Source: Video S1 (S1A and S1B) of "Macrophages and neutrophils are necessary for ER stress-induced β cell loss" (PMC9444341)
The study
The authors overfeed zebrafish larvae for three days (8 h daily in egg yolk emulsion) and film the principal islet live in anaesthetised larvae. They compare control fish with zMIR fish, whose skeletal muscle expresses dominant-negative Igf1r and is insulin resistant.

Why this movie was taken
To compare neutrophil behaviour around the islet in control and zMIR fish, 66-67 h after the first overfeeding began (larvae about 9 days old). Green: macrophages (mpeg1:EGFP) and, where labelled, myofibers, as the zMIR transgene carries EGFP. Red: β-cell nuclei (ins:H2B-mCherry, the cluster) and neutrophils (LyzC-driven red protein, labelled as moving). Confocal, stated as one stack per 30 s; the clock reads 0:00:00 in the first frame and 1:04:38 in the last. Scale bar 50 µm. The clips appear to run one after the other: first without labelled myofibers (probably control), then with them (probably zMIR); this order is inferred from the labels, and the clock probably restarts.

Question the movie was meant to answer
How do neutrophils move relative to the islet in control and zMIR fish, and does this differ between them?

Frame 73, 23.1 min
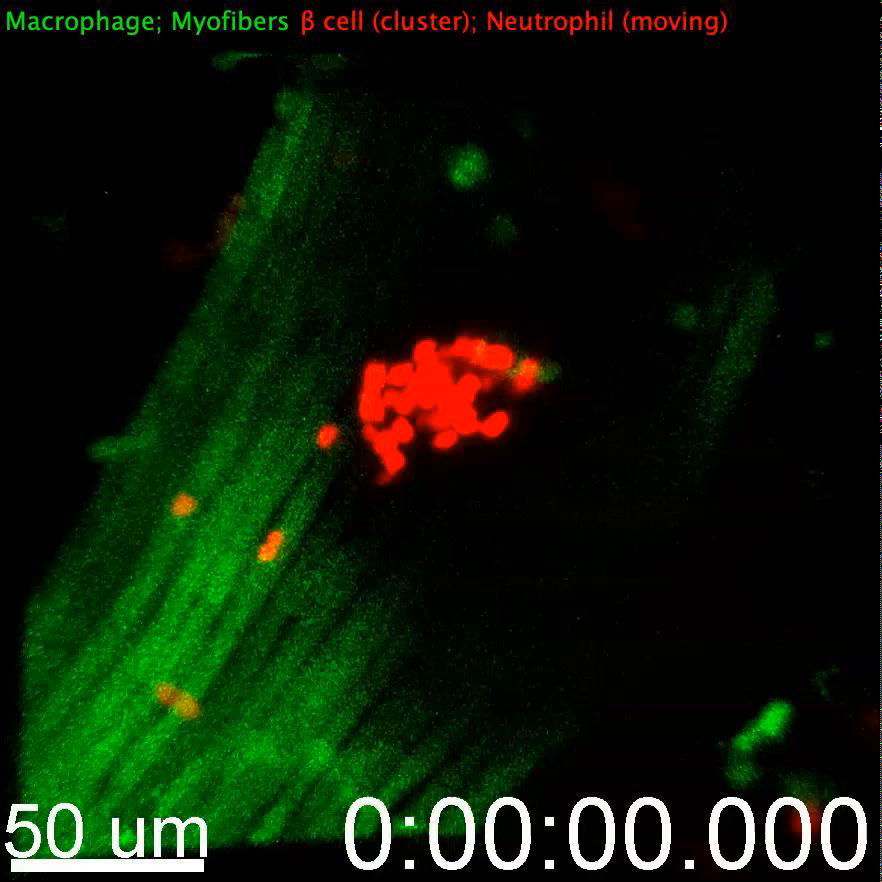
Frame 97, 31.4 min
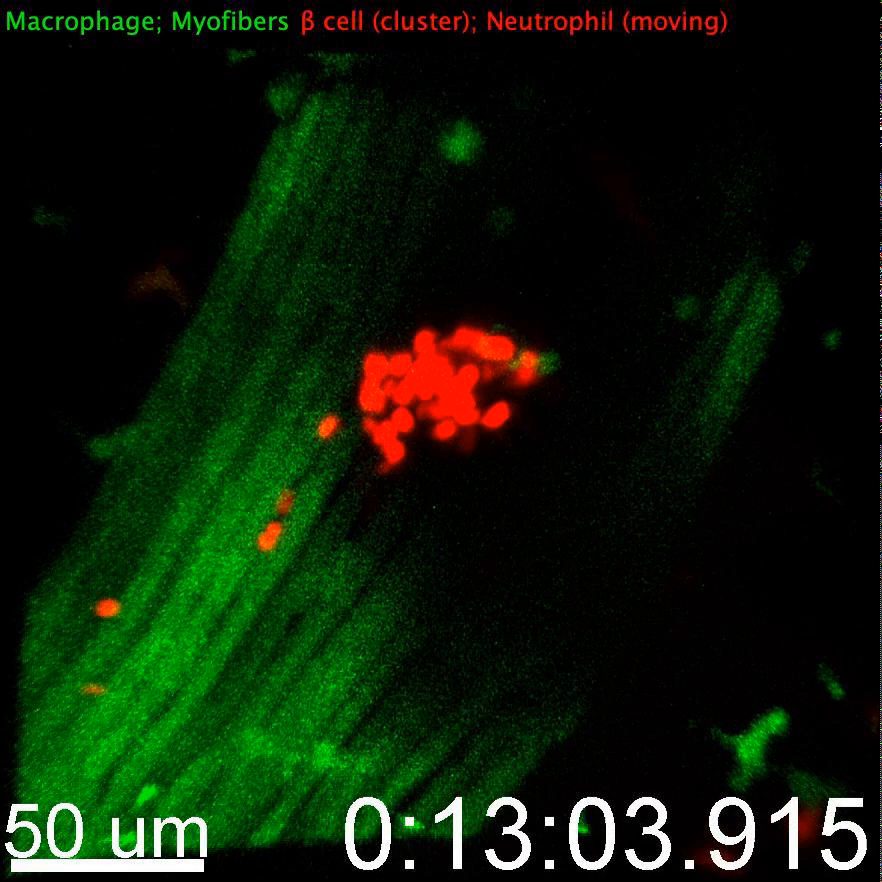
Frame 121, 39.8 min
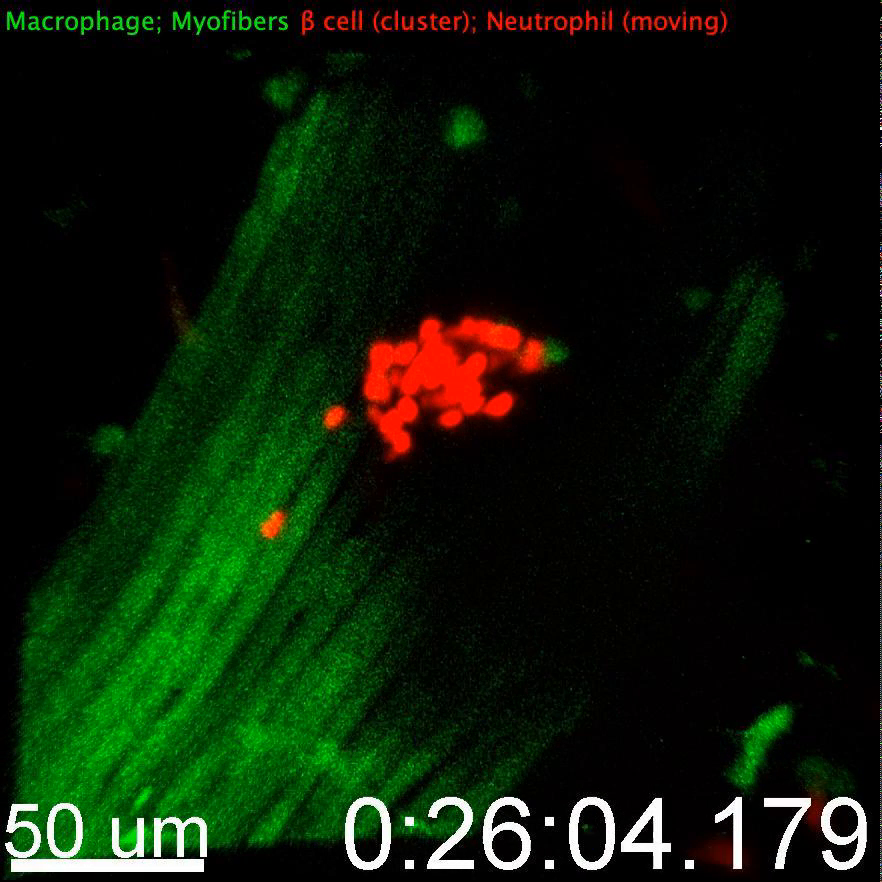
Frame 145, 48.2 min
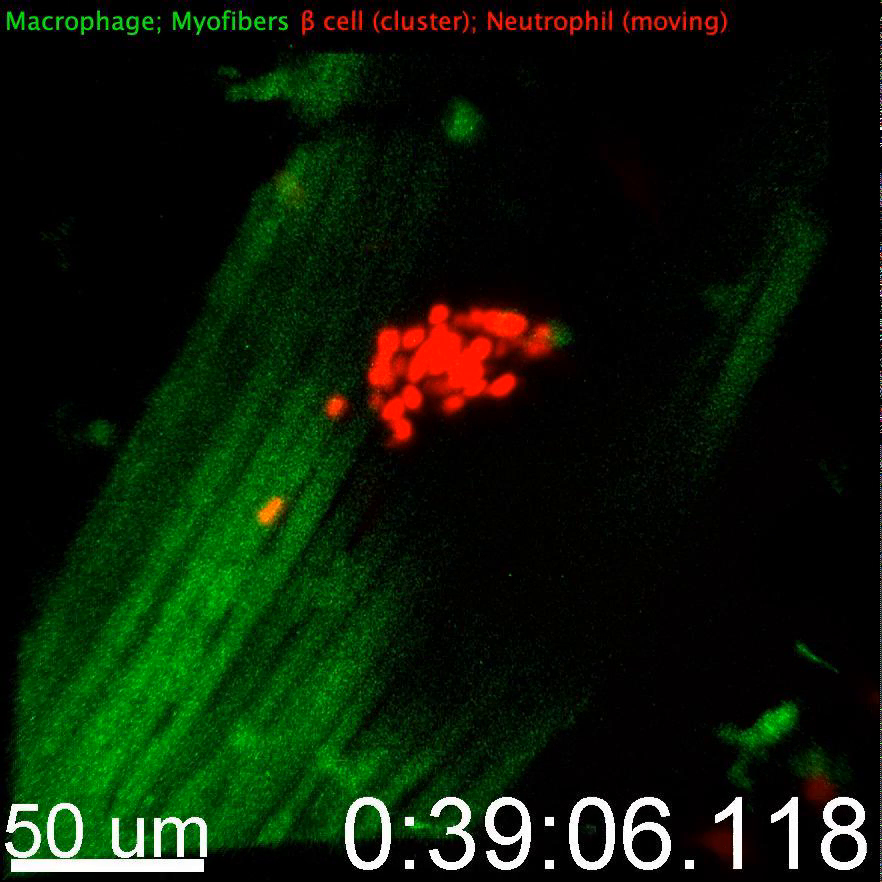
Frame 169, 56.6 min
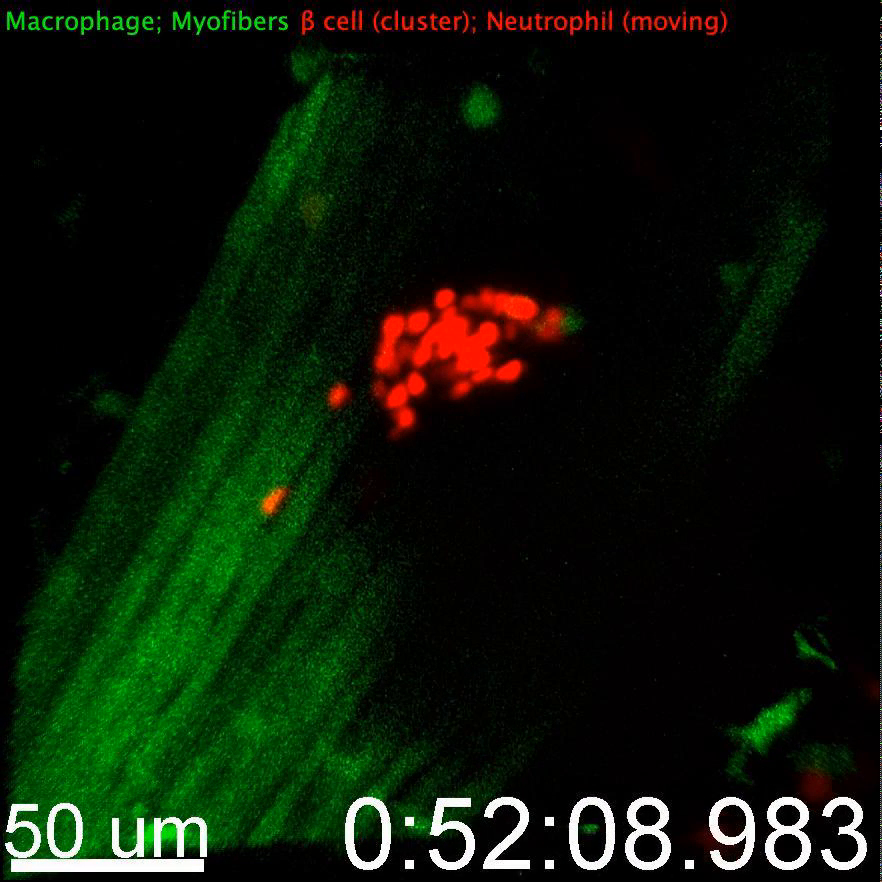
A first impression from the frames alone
Brief neutrophil-like appearances are much more frequent in the zMIR fish, without retention at the islet. Seen: LyzC-type cells flash up around the zMIR islet far more often than in the control during the first ~39 min, mostly for one stack, and none stays. The clocks show ~65 s per control stack and ~33 s per zMIR stack, yet the notes' count at matched sampling still favours zMIR (32-44 against 11). Inference: more circulating or marginated neutrophils, rather than islet-directed homing, could come from overfeeding plus insulin-resistant muscle. Faster flow, a different imaged depth or a brighter reporter are alternatives. There is one fish per condition.

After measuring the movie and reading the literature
More brief neutrophil passes in overfed muscle-insulin-resistant fish
In one overfed fish with insulin-resistant muscle, brief red neutrophil-like spots appeared about three times more often per image stack than in one control fish (44-54 against 17 in 60 matched stacks), most steeply next to the islet, where the paper already reports more neutrophil visits.

What cannot be tested comes first: there is one fish per condition, no vessel label, no flow speed and no neutrophil count, so the proposed cause (more circulating neutrophils) is untested.

The excess itself is there. After aligning on the islet and subtracting a running median, I count 98 brief red events in 120 zMIR stacks and 17 in 60 control stacks, leaving out one lingering zMIR cell. The control clip steps about 65 s and the zMIR clip about 33 s. With every second zMIR stack, 54 or 44 events remain in 60 stacks, 2.6-3.2 times control. Events cluster in time, so the interval is wide: lower bounds run from 1.35 to 0.9 depending on the block length.

The events differ in kind. Control events are mostly a few crawling cells; only 6 of 17 are isolated. In zMIR 67 of 98 are isolated, as many as shuffled times would give. Some are streaks repeating in one lane above the islet, which suggests passage in blood. The authors title Video 3B as neutrophil trafficking in blood vessels. But only 16 of 98 events are clearly elongated, some neutrophils in Video S2 also lack a nearby successor, and Fig. S5B shows brief visits beside a macrophage. Vessel passage is therefore likely for a share, not shown.

Parts of the claim fail or narrow. 'None stays' is too strong: a faint cell creeps through the whole clip, and the saturated islet hides any stay within it. The busy first 39 minutes are not special to zMIR: the control falls as well, from 14 to 3, and the zMIR signal dims at that time. 'Rather than islet-directed' is not supported: the excess is steeper within 15 um of the islet (10-13 against 1) than beyond 30 um (39-43 against 18). That favours a local component, though the control count is only one.

The central contrast is already published. Fig. 5B plots about 2 control and 19-20 zMIR visits, n=4, the scale of my 1 and 23. What I did not find there is the excess away from the islet, a split into flowing and crawling cells, or the longer control step. If Fig. 5B's control counts came from clips like this, they could be low by up to about twofold, too little to cancel a tenfold difference (inference). Bloodstream entry of zebrafish neutrophils through Cxcl8b and Cxcr2 is known after injury. The useful remainder is a caution: visits counted from 30 s stacks may mix passing and crawling cells.

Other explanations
1) Islet-directed recruitment through Cxcl8a (authors). For: near-islet ratio 10-13x (control count 1) against 2.2-2.4x beyond 30 um; visits fall in cxcl8a, irf8 and tnfa mutants (Fig. 5E) and with ER-stress relief (Fig. S5A). Against as sole cause: distant events are raised as well. Contributes 50%; sole cause of the field-wide excess 15%.
2) Different field or depth, with more perfused vessels in the zMIR stack. For: events lie in a lane and at the left edge over muscle; rate falls as signal shifts. Against: replicated near-islet contrast in Fig. 5B. 40% for the distant excess; inseparable here.
3) Sampling interval alone: rejected as sole cause; matched sampling keeps 2.6-3.2x.
4) Brighter reporter or display: zMIR events are brighter (48 against 2 above peak 100, a check, persistent cell included), but the excess holds at thresholds 12-60. Sole cause 10%.
5) Faster flow: more passes without more cells; speed not measurable. 20%.
6) Few-fish chance: one fish each, and with 10-stack blocks the ratio interval touches 1. For any genotype claim from this clip alone this cannot be excluded.
7) Non-neutrophil red signal: 5% for bright events; possible for the faint orange cell.

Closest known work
Nearest: PMC9444341 (source, opened): same genotype contrast in brief neutrophil visits at the islet, replicated. Left over here: a 2.2-2.4x excess also beyond 30 um, mostly single-stack appearances, and the control clip's longer step, all from one fish per condition.
PMC5470028 (opened, passages): zebrafish neutrophils enter blood after severe injury through Cxcl8b/Cxcr2, while Cxcl8a guides them to the wound. Same: circulating neutrophils imaged in larvae and mobilised by inflammation. Differs: injury, tail vein, no diet, muscle or islet.
PMC8209420 (opened, passages): high-cholesterol feeding draws neutrophils into larval gut. Same: diet-driven neutrophil response. Differs: no circulation or islet counts.
PMC6405052 and PMC5824421 (abstract openings only): microbiota/serum amyloid A and neutrophil activation; cholesterol and neutrophilia. Leads, not tests. No paper on neutrophil pass rates in larvae with insulin-resistant muscle came up.

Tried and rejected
Whole-frame registration let moving text leak in (discarded) and was redone with text cropped. Counts with the faint persistent cell inflated zMIR (162 merged), so it was left out. Interval difference alone: rejected by alternate-stack sampling. Dimming alone as the cause of the late drop: rejected by scaling, but focal shift is not excluded. Independent-event p-values: replaced by block bootstrap. In-islet visits in S1: not scorable, both labels red and saturated. First S2 run ran out of memory, repeated at half size. My earlier statement that most near-islet events are single-stack was untested; now checked, 18 of 23.

